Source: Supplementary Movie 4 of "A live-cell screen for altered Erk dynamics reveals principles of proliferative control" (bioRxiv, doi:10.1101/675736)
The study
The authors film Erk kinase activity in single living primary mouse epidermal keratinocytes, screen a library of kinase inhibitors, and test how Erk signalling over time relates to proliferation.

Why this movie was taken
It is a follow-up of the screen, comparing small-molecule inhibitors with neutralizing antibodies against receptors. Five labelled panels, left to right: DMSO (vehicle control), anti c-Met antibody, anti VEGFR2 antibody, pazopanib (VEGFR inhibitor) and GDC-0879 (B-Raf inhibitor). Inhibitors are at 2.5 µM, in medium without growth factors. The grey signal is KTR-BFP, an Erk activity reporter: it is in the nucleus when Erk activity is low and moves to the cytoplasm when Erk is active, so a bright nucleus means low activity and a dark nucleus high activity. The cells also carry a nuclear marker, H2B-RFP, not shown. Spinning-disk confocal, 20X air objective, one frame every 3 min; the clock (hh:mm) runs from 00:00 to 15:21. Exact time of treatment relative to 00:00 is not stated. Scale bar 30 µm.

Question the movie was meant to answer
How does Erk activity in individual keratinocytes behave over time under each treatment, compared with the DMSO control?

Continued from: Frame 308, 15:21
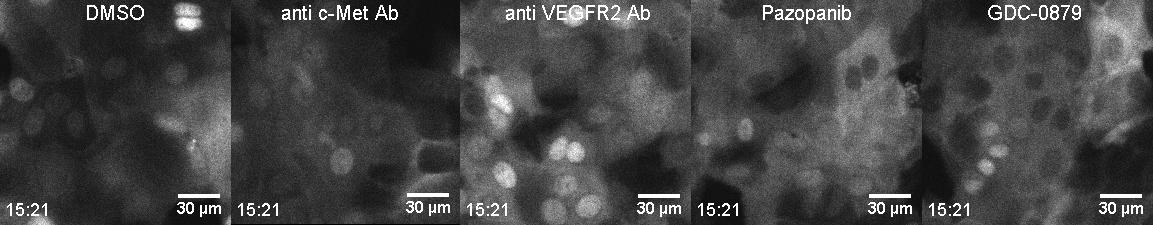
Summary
Keratinocytes switch Erk on through Ras, Raf and MEK, then phosphatases and feedback switch it off; KTR leaves the nucleus and returns as they do. Vehicle cells were low at most moments but pulsed repeatedly: one strongly nuclear cell fired eight times between 03:54 and 12:12, about every 70 minutes, while a bright pair stayed nuclear throughout. Under anti-VEGFR2, the bright pair discharged about every 40 minutes from 00:15 to 03:48, with falling amplitude, then irregularly; activity became widespread by 08:09. Pazopanib cells alternated pulses with clustered rises, the broadest from about 13:30 to 14:45. Anti-c-Met cells showed shared rises, the broadest from 11:06 to 11:45, and had reset by 13:03. GDC-0879 held most of the sheet high, fitting paradoxical Raf activation, although a few cells turned low for a time. Cells divided in DMSO (clearest 03:36 to 04:33), anti-VEGFR2 (03:36 to 04:30), anti-c-Met (11:48 to 12:54) and GDC-0879 (04:57, 06:42 to 08:15, 13:30 to 14:15), and probably pazopanib (by 08:39). Recovery of pulses after each shut-off suggests that the pathway is excitable, not bistable.

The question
The movie answers partly. The clearest contrast is between sustained high Erk under GDC-0879 (dark nuclei at 04:00, 08:09 and 10:48, and in most cells at 15:21) and pulses from a low baseline in DMSO. Both antibodies permit pulsing, so neither blocks Erk. In cells followed from a nuclear-KTR state, larger discharges were about as frequent in DMSO as under anti-VEGFR2 (roughly 0.3 per hour each), higher under pazopanib (about 0.5) and rare under GDC-0879 (about 0.1). These counts miss shallow pulses and come from one field per condition, so a rise with pazopanib is only suggested and none is shown for the antibodies. Treatment time is unknown, reporter expression is weak under anti-c-Met, and antibody blocking was not verified. The movie cannot say whether pazopanib acts through VEGFR2 or off target.

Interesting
First, newly divided cells filled their nuclei with KTR even under GDC-0879, while neighbours excluded it (07:51 to about 10:12, and from 14:15). Erk may fall at mitotic exit despite paradoxical Raf activation, or rebuilt nuclei may import reporter faster than Erk phosphorylates it. The divisions are clear, the cause is not. A FRET Erk sensor, or phospho-Erk staining of daughters, would decide.

Second, under anti-VEGFR2, touching neighbours fired in changing order, and one stayed low beside a firing cell (14:42 to 15:21). This argues against obligatory relay, with moderate confidence; refractory cells could still hide one. Blocking ligand shedding or EGFR, with cross-correlation of many neighbours against shuffled pairs, would separate signalling from chance.

Third, dividing cells with a readable nucleus excluded KTR just before the envelope broke down, under anti-VEGFR2 (03:27), faintly in DMSO (03:27), under anti-c-Met (11:42) and twice under GDC-0879 (06:39, 13:27). An Erk pulse could precede mitotic entry, or a mitotic kinase such as Cdk1 may phosphorylate the reporter. GDC-0879 nuclei were dark anyway, so the untreated and antibody cells matter most. A phospho-mutant KTR across many divisions would test it.

